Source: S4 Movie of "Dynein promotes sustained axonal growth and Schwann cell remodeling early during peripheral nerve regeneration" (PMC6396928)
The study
The authors cut ventral motor nerves with a laser in living zebrafish larvae at 5 days post-fertilization and film regeneration, testing what the molecular motors kinesin-1 and dynein do in the injured axons and in the surrounding Schwann cells.

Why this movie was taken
It is the wild type reference for cytoskeletal behaviour in regrowing motor axons, to be compared with dynein heavy chain (dync1h1) mutants. Motor neurons carry mnx1:Gal4; UAS:lifeact-GFP-v2a-EB3-RFP, so lifeact-GFP labels actin (green) and EB3-RFP labels microtubules (magenta). Single panel; images are maximum intensity projections of live image stacks. The printed clock runs from 485 to 665 mins; its zero is not stated, but is probably the nerve cut. Arrowheads are added by the authors; in the matching figure green ones mark actin and magenta ones mark microtubules. The frame interval is not stated, and no scale bar is visible in the first or last frame.

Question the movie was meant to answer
How are actin and microtubules arranged in regrowing wild type motor axons, and how does each change over time?

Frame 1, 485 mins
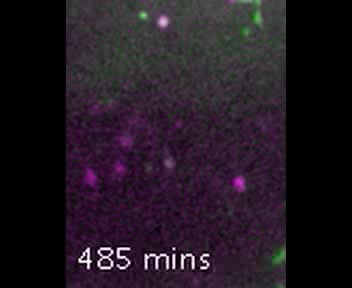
In this larva, spinal motor neurons are regrowing axons toward ventral muscle after their nerve was cut. In axons generally, microtubules form the shaft's core and carry kinesin cargo outward and dynein cargo back toward the cell body. At the growth cone, actin filaments build filopodia and lamellipodia that explore the tissue, and microtubules follow into the protrusions that are stabilised. Lifeact-GFP reports the actin. EB3-RFP binds growing microtubule plus ends, though at this resolution it will probably read as bulk microtubule-rich axon rather than single comets. The movie asks how the two are arranged as a wild type axon advances, as a baseline for dynein mutants.

About eight hours in, if the clock starts at the cut, no continuous axon crosses most of this territory. Lifeact-labelled processes reach only its margins; the branched, actin-rich piece at one edge, with little EB3 beside it, could be the front of a regrowing axon, probably arriving from the spinal cord side. The scattered round EB3 spots, one also strongly lifeact-positive, are not joined to any shaft. They are probably remnants of degenerated distal axons or autofluorescent cells, and a single frame cannot separate these. Growth itself cannot yet be judged.

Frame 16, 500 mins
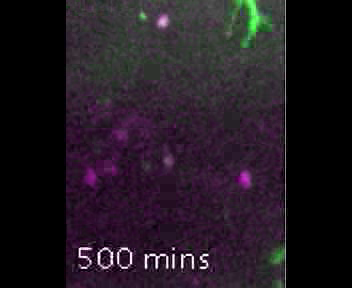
The axon front at the field's edge has pushed forward, and it is doing so with actin. Within 15 minutes the sparse lifeact fragments there became one thick, continuous process with side branches, its tip now further into the empty territory. The paired spots nearby kept their positions, so tissue drift does not explain this. This supports the earlier guess that the piece is a regrowing axon's leading end.

Little EB3 is visible within the bright process, so microtubules have probably not yet filled it in quantity, although strong lifeact signal could mask a weak EB3 one. Actin polymerisation at the membrane is probably extending several branches at once, each testing the tissue before any is stabilised. Some of the brightening could also be the process entering the imaged volume.

Several isolated EB3 spots moved by about their own width while the paired spots stayed still, and none joined the axon. This fits motile cells, or debris carried by them, better than growing microtubule tips.

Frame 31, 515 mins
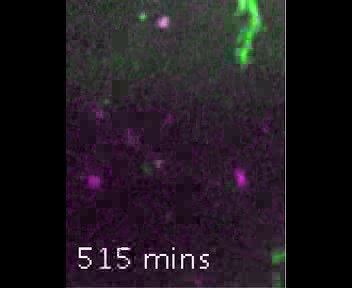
The axon is now concentrating its growth on one route. At 500 mins its front was forked, with a side branch on each flank and a faint lifeact-labelled thread ahead of the leading tip. By 515 mins the flanking branches had shortened or folded in against the shaft, and strong actin signal had advanced along the thread's path. The thread was probably a filopodium that gained adhesion and was then thickened by further actin assembly, while less well anchored branches were withdrawn. The shaft looks like two strands lying close together, so a second axon or a branch running alongside is possible.

EB3 is still not clearly visible in this newly occupied stretch, so actin appears to lead, though masking by lifeact remains possible.

Away from the axon, one of two neighbouring EB3 spots has almost disappeared while the other persists. This could be debris clearance, or a cell leaving the imaged volume.

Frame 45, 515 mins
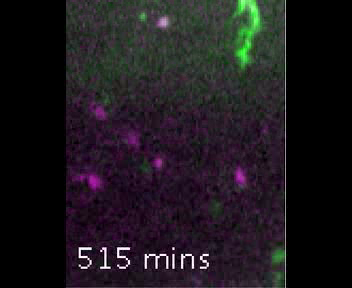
No biological time has passed: the clock still reads 515 mins, and the differences come from the picture sharpening as compression clears. The axon has therefore neither grown nor retracted, but its front is easier to read. Lifeact labels two strands that part around a small gap and come together nearer the tip, which fits two closely apposed axons, or one axon with a branch running alongside. The leading end is slightly broadened with a short point, probably a small growth cone bearing a filopodium. EB3 is still not distinguishable within this stretch, so actin still appears to dominate the front, although masking remains possible.

Several EB3 spots away from the axon, barely visible before, are now distinct. The missing one of the two neighbours is still absent from its place, while the other has gained a tail on its far side. The lost spot was therefore cleared, left the imaged volume or moved. None of these spots joins the axon, so they still fit debris or cells better than its microtubules.

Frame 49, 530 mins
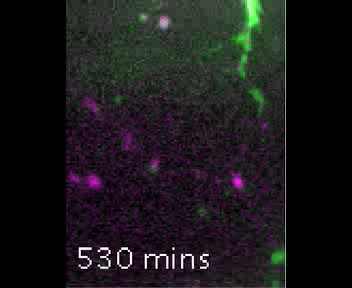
The axon front is changing from a broad tip into a slim shaft with actin further ahead. The two lifeact strands that parted around a gap have closed into one thick, very bright trunk, either because the apposed processes zippered together or because one folded in. The former broad tip has narrowed to a thin process reaching slightly further, leaving a short side protrusion behind it, probably a new or surviving branch.

Ahead of this process, a curved lifeact-positive segment now occupies territory that was empty 15 minutes ago. It is probably the growth cone or a filopodium of the same axon, joined by a neck too thin or actin-poor to detect, but a second process entering the imaged volume would look the same.

Where the trunk enters the field it has gained a pale core that equally bright lifeact lacked at 500 mins, so EB3-labelled microtubules are probably beginning to fill this most proximal stretch. The thin process and the advanced segment show no clear EB3; the small EB3 spot just beyond was already present, so it is not a newly arrived microtubule tip.

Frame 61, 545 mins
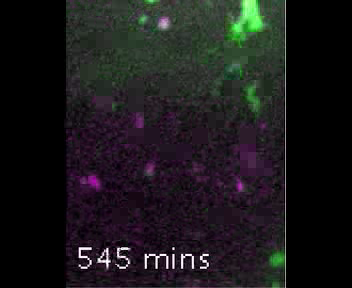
The axon front has swung back from a slim leading process to a broad, actin-rich one, so its advance is not steady. Lifeact now fills a wide trunk ending in two lobes further back along the path, and the bright thin process that led at 530 mins is no longer visible on its route. The axon has probably retracted it, or its actin has disassembled or flowed back to leave a neck too thin to see. The renewed splitting weakens my suggestion that the strands had stably zippered together.

Faint lifeact traces lie off to one side of that route, beyond one of the lobes. They probably belong to a second, thin branch rather than to the lost process.

The actin-positive segment ahead has kept its position and changed shape only slightly. It therefore did not withdraw with the trunk, which suggests it is anchored to the tissue, is a separate process, or has been left behind as a fragment.

EB3 overlap remains weak and confined to where the trunk enters the field, with none clear in the lobes or the segment. Microtubules have therefore not followed this actin outward.

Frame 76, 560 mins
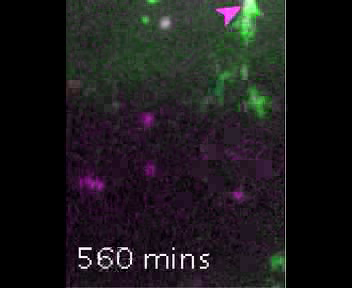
Microtubules are now probably building up in the axon trunk, behind its actin-rich front. The authors' first microtubule arrowhead marks the trunk, where the whitish core has strengthened since 545 mins, suggesting more EB3 overlapping lifeact. The trunk has also slimmed from two broad lobes to a narrower shaft, so this resembles consolidation: in growth cones generally, microtubules enter a stabilised region while actin at its edges is withdrawn.

Ahead, the curved lifeact segment has broadened into an irregular patch reaching slightly further. This growth argues against an abandoned fragment and fits an active growth cone, probably joined to the trunk through the faint signal between them. It shows no clear EB3, so actin still leads.

The second, thin actin-positive branch persists. It diverges from the main path, with more continuous lifeact than at 545 mins.

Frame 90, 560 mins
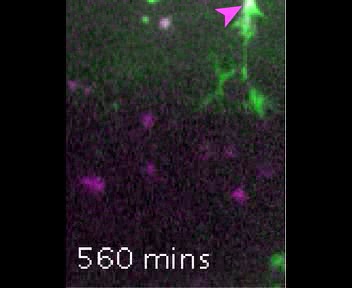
No biological time has passed: the clock still reads 560 mins, and the picture has only sharpened as compression clears. The axon's front is now readable as a trunk that narrows abruptly into a fine, straight lifeact-positive thread, ending in a small swelling just short of the advanced actin patch. This supports the patch being the axon's own growth cone, joined by a thin neck, although a short gap remains.

The second branch is forked, with several slender arms, one reaching toward the thread. It is probably a side branch with filopodia sampling another route, but its attachment is not visible.

The whitish core stays in the trunk beside the authors' arrowhead, while the thread, fork and patch show no clear EB3. Microtubules therefore probably remain concentrated behind these actin-rich extensions, though a few in the thread could escape detection.

The patch now looks compact and elongated, so my claim that it had broadened was partly compression and is weak evidence of growth.

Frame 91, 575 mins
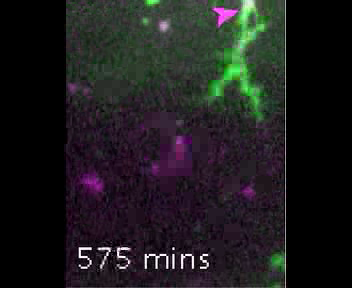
The axon has turned its scattered actin-rich outposts into one connected, branching arbor. The trunk now runs without a break to a fork: one arm occupies the territory of the side branch, whose attachment was hidden at 560 mins, and the other reaches the former actin patch. This strengthens the view that both belong to the regrowing axon, though a closely apposed second axon remains possible. The farthest tip has barely advanced, so these 15 minutes went mainly into thickening the links behind it, probably by actin assembly and delivery of membrane and cytoplasm along the thin neck.

The whitish core now extends beyond the authors' arrowhead, along the trunk toward the fork, where only a fine thread ran before. Microtubules are therefore probably following into the consolidated shaft, although bright lifeact could contribute. Both arms remain mainly lifeact-positive, so actin still leads at the tips. The trunk again parts around a gap, so its strands had not fused permanently.

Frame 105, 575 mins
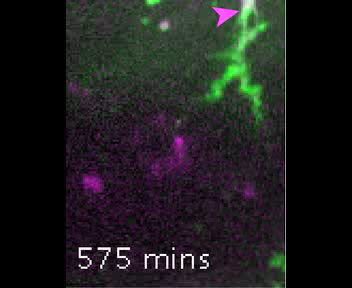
No biological time has passed: the clock still reads 575 mins, so the axon has neither grown nor retracted, and the clearing compression only makes its cytoskeleton easier to read. The whitish overlap of EB3 and lifeact is strongest where the trunk enters the field and drops near the authors' arrowhead, continuing only as a weaker pale core to just past the fork. My earlier reading of microtubules reaching toward the fork therefore needs tempering: they are probably dense in the proximal trunk and sparser ahead, though bright lifeact could produce some of this paleness.

Both arms taper to fine, lifeact-positive ends without clear EB3, and a faint spike leaves the trunk just behind the fork. These are probably filopodia, which would let the axon sample several routes before microtubules stabilise one.

The EB3 signal ahead resolves into a spot with a diffuse, curved tail, still separate from the axon, so it fits debris or another cell better than advancing microtubules.

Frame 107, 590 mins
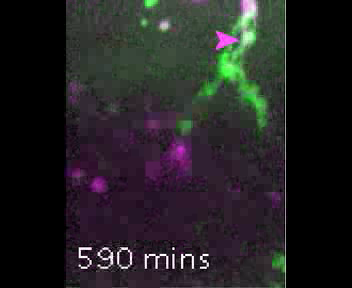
Microtubules are now advancing down the axon while actin extends one of the two arms well ahead of them. EB3 has become strong enough to outweigh lifeact where the trunk enters the field, which weakens the worry that lifeact saturation alone made the core pale. The pale overlap continues to a bright swelling, where the authors have moved their microtubule arrowhead nearer the fork. Microtubules have probably grown or been transported into this stretch as it consolidated. A short branch on the trunk's flank and the spike behind the fork are no longer distinct, consistent with pruning along the maturing shaft.

Actin has gathered into a thick node at the fork. The arm on the former patch's route has thickened, but its tip has advanced only slightly. The other has drawn out into a faint, thin thread ending in a small lifeact-rich bulb, nearly twice as far from the fork as its tip was at 575 mins. The bulb is probably this arm's growth cone, having moved ahead on a narrow neck. Neither arm shows clear EB3, so microtubules have probably not committed to either route.

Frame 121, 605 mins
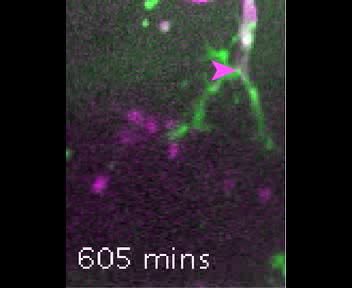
Microtubules have now reached the fork, and the shaft behind it is consolidating. EB3 dominates the proximal trunk and continues through a slim, pale stretch to the branch point, where the authors have moved their microtubule arrowhead. The thick actin node there has broken up as EB3 arrived, leaving a small lifeact-rich spur on one side. This fits microtubules taking over the core while actin disassembles or moves into the branches, though the order within these 15 minutes is unseen.

Both arms are advancing with actin at their ends. The straighter arm has become longer and thinner. The arm that ended in a bulb at 590 mins has gained a thicker shaft right out to its tip and a short side protrusion, probably a filopodium; this arm is now slightly the longer of the two. The bulb was therefore its growing end. Paleness just past the fork hints at microtubules entering the straighter, shorter arm, but neither distal end shows clear EB3. The EB3 spots nearby have rearranged without clearly joining the axon, so they are probably cells or debris.

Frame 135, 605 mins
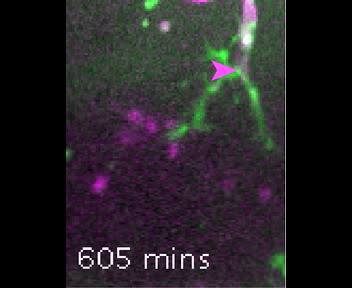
No biological time has passed: the clock still reads 605 mins, and the axon, both its arms and the surrounding EB3 spots are unchanged, so this is the same moment in regrowth.

The held image does refine where the cytoskeleton lies. EB3 is strong in the proximal trunk, overlaps intense lifeact in the swelling below it, and falls to a weak, greyish signal in the slim stretch to the fork. Microtubules have therefore probably reached the fork only in small numbers. Weak overlap continues into the first part of the straighter, shorter arm, and a single pale spot lies in the first part of the longer one. A few microtubules may thus be entering both arms, with the shorter arm slightly ahead.

Faint lifeact traces lie between the swelling and the actin-rich spur. The spur could thus belong to a second strand parting from the trunk, rather than being a remnant of the dispersed node.

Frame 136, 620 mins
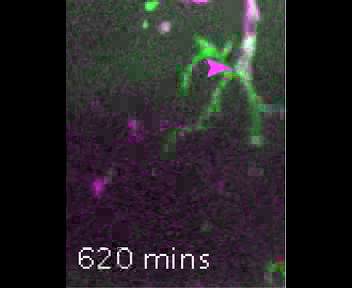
The axon has filled its shaft with microtubules as far as the fork while actin keeps changing the routes beyond it. The slim, greyish stretch behind the fork has become thicker and paler, with strong EB3 and lifeact overlap up to the authors' arrowhead. Microtubules that had probably reached the fork in small numbers now seem established there, probably by polymerisation and transport into the widening shaft.

The small lifeact-rich spur has grown into a branched process, with one arm curving away distally. This shows it is a live growth front rather than a remnant of the dispersed node. Its link to the trunk remains faint, so it could be a side branch or a second axon.

The longer arm has extended by about a third and tapers to a thin, bent end. The shorter arm has instead lost its forward point: it now ends further back in a blunt, lifeact-rich tip and sends a new branch sideways out of the field. One arm is therefore advancing while its sister turns to testing another direction.

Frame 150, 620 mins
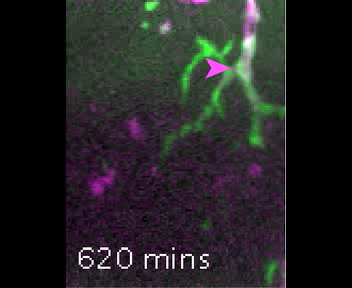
No biological time has passed: the clock still reads 620 mins, so the axon has not grown, and clearing compression only resolves its cytoskeleton better. Microtubules have probably passed the fork into both older arms. The pale overlap of EB3 with lifeact runs down the shorter arm to where it sends out its side branch, and more weakly into the first part of the longer arm. The shorter arm has therefore probably received microtubules first, although it is not the one that has just advanced. Beyond these points both arms are mainly lifeact-positive, so actin still leads.

The shorter arm ends in an actin-rich swelling, probably a small growth cone. The longer arm is uneven in actin, with a side protrusion and a fine tip, consistent with continued probing.

The new branched process is intensely lifeact-positive without clear EB3, and its connection to the trunk remains unresolved.

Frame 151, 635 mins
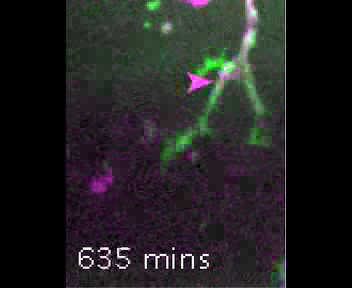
Microtubules are now advancing past the fork into the longer arm, while several actin-rich side processes disappear. EB3 has become clear in the first part of this arm, where the authors have moved their arrowhead, and gives way to lifeact further out. This strengthens the earlier hint of entry at its base, probably by polymerisation and transport into a stabilised branch. The shorter arm is also paler along much of its length, so microtubules may be entering both arms, with the longer one more strongly invested.

The new branched process has lost its spread arms and is now a compact, intensely lifeact-positive strip meeting the longer arm's base. This favours a side branch that has partly retracted, though a second axon lying against the arm is possible. The shorter arm's side branch is no longer visible, consistent with pruning, although coarse compression could hide a thin remnant.

The longer arm's distal part has thickened with actin, but neither tip has clearly advanced, so this interval mainly brought consolidation.

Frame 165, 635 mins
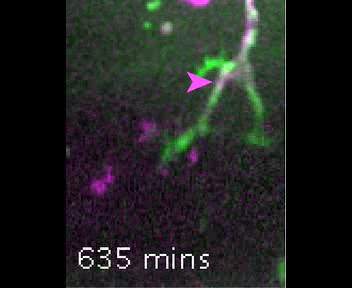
No biological time has passed: the clock still reads 635 mins, so the axon has not grown, and clearing compression only shows its cytoskeleton better. Microtubules are probably dense in the longer arm only over a short stretch. EB3 overlaps lifeact strongly from the fork to about the authors' arrowhead, continues more weakly along the shaft, then gives way to an actin-filled swelling and a fine tip, probably its growth cone.

The shorter arm is also pale along roughly its first two thirds, so microtubules probably persist there rather than having left for the longer arm. Its end spreads sideways into a small actin-rich foot without clear EB3, which fits a growth cone probing the tissue rather than advancing.

The intensely lifeact-positive side process curves away from the longer arm's base and bears a small spike, probably a filopodium. It appears continuous with that base, favouring a side branch, though a second axon remains possible.

EB3 spots near the longer arm's tip do not clearly join it, so they are not evidence of microtubule arrival.

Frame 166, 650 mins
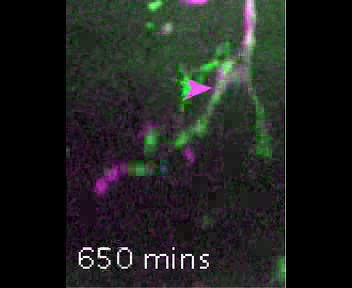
Actin-driven outgrowth has resumed while microtubules continue to settle in behind it. The proximal trunk has become straighter and richer in EB3. The pale overlap of EB3 and lifeact now continues a little further into the longer arm, where the authors have shifted their arrowhead slightly distally, so microtubules are probably extending as this arm consolidates.

The longer arm's actin-rich end has thinned, and two separate lifeact patches now lie ahead of it on diverging paths. Its growth cone has probably split or sent out two protrusions, but coarse compression hides any connection. One patch approaches EB3 spots that were already there, so their closeness is not microtubule arrival.

The side process has lengthened and ends in a spiky, lifeact-rich spread partly covered by the arrowhead. It is therefore exploring again, and its compact form at 635 mins was probably a pause or partial retraction rather than pruning. The shorter arm's tip has moved slightly forward, carrying its actin-rich end with it, so it is inching ahead rather than fully stalled.

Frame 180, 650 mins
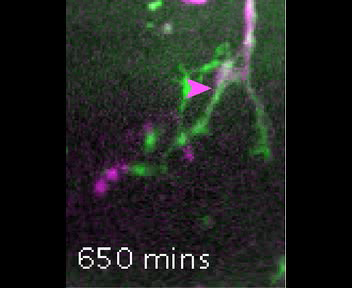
No biological time has passed: the clock still reads 650 mins, so the axon has not grown, and clearing compression only resolves its cytoskeleton better. Microtubules have probably filled the fork itself, where EB3 overlaps lifeact across a broadened junction with a small gap. They thin out near the authors' arrowhead; beyond it the longer arm is mainly actin, with only weak EB3.

This arm ends in two lifeact-rich swellings and a fine thread, probably a filopodium, directed toward one of the separate patches ahead. That patch is therefore probably the arm's own extension, although a gap remains, while the other patch still shows no connection.

The side process carries several thin spikes and a longer point reaching toward the longer arm's tip, which fits an exploring growth cone with filopodia and no clear EB3.

The shorter arm still ends in a sideways, actin-rich foot, set slightly further out than at 635 mins, so it is probably still probing as it creeps forward. EB3 along this arm is now faint beyond its base.

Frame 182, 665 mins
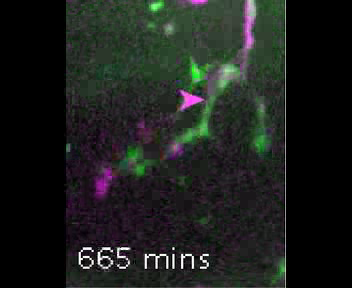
The axon is consolidating its longer arm, with microtubules extending behind an actin-rich distal end. EB3 still outweighs lifeact in the now slim proximal trunk. The pale overlap runs through the fork to the authors' arrowhead, which has moved further along this arm. Beyond it, the arm's separate swellings have merged into a more even, lifeact-rich shaft with a bend, probably as actin and cytoplasm fill the narrow links between them.

The side process has partly retracted: its long distal point is gone, leaving a compact actin-rich body with one spike. Its regrowth at 650 mins was therefore short-lived. The shorter arm's sideways foot has rounded up and drawn back slightly, and its link to the fork is hard to follow through coarse compression.

The two lifeact patches ahead now lie close together, which weakens my reading of diverging routes. An EB3 spot abuts the longer arm's tip, but a similar spot was already nearby, so microtubules have probably not reached the tip.

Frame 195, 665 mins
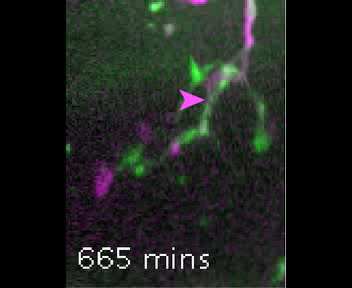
No biological time has passed: the clock still reads 665 mins, so the axon has not grown, and clearing compression only resolves its cytoskeleton better. Microtubules probably extend past the authors' arrowhead to the longer arm's bend: EB3 overlap is thin between the two, clearer at the bend itself, and lost in the lifeact-rich shaft beyond. Beside this arm's base, EB3 lies where lifeact is faint, so microtubules there are probably no longer surrounded by much actin.

An EB3 spot sits at this arm's tip, and a faint thread continues from it toward the lifeact patch ahead. The patch is therefore probably the arm's own leading end. The spot could be microtubules within it, but a neighbouring cell or debris remains possible.

The side process keeps a lifeact-rich strand to the fork. The shorter arm also remains attached by a thin thread, with faint EB3 in its middle, and ends in a rounded, actin-rich swelling, probably a paused growth cone.

Across the movie, actin led changeable branches, while EB3 advanced more steadily behind, from trunk through fork into both arms, and finally furthest in the longer one.

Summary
A regrowing motor axon extends with actin, which pushes out and withdraws protrusions, and its microtubules then probably consolidate the shaft behind. At 485 mins only lifeact-labelled fragments reached the edge of this territory. By 545 mins the axon front was a thick, lifeact-rich trunk with a separate actin-rich segment ahead, and by 575 mins these had become one forked arbor. EB3 overlap was probably present in the most proximal trunk from 530 mins and stronger from 560 mins. It outweighed lifeact there at 590 mins and reached the fork by 605 mins. It entered the shorter arm first (605–620 mins), then became denser and reached further in the longer arm from 635 mins.

Meanwhile actin stayed changeable: a leading process withdrew by 545 mins, a node at the fork broke up by 605 mins, and a side process spread, shortened and spread again. The longer arm advanced in bursts (590, 620 and probably 650 mins), while the shorter arm gained little length after 605 mins. By 665 mins the trunk was slim and EB3-rich. The longer arm had an actin-rich end, probably linked by a fine thread to a patch further ahead, while the shorter arm ended in an actin-rich swelling. A second, closely apposed axon cannot be excluded.

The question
The movie answers partly. The arrangement is fairly clear: microtubules occupy the proximal shaft and actin dominates the branches and tips (590, 635 and 665 mins). Over time, EB3 advances from trunk through fork into both arms, while the trunk changes from lifeact-rich (545 mins) to EB3-rich (665 mins). Actin moves outward with the growing ends, but also extends and withdraws locally.

Early frames are weaker, because bright lifeact could hide sparse EB3. The authors' arrowheads follow the longer arm and guide some readings; compression obscures fine links, and each time point is a single held image. Single comets, polarity and speed cannot be judged. One wild type axon cannot show what dynein does by itself. In the companion mutant movies EB3 gathers in swellings or loops near the front instead of advancing along a shaft, but these are also single examples.

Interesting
1. EB3 entry alone did not predict which arm would grow. The shorter arm held EB3 along much of its length by 620 mins yet scarcely lengthened after 605 mins, while the longer arm advanced with little EB3 and gained it afterwards. Microtubule entry might follow successful actin outgrowth rather than select the branch. Confidence is low, with one axon and weak signal. Track many forks, then locally stabilise or disrupt microtubules in one arm.

2. The trunk slims and loses lifeact signal as EB3 rises (545–665 mins). Consolidation may couple actin loss to microtubule filling. Bleaching is an unlikely cause, because a stationary lifeact-positive spot kept its brightness until 650 mins; focus could contribute, and the mechanism is unknown. Measure each channel against a membrane marker, with microtubule entry blocked.

3. Several EB3 spots lack lifeact, although the v2a construct makes both proteins from one transcript, and some move by about their own width within 15 minutes while landmarks stay still. They may be axon debris inside motile phagocytes, where acid quenches GFP but spares many red proteins, as in mCherry-GFP lysosome reporters (PMC6961211). Confidence is low to moderate, since autofluorescent cells would look similar. Image uninjured and non-transgenic larvae, and combine macrophage or Schwann cell reporters with an acidity dye.

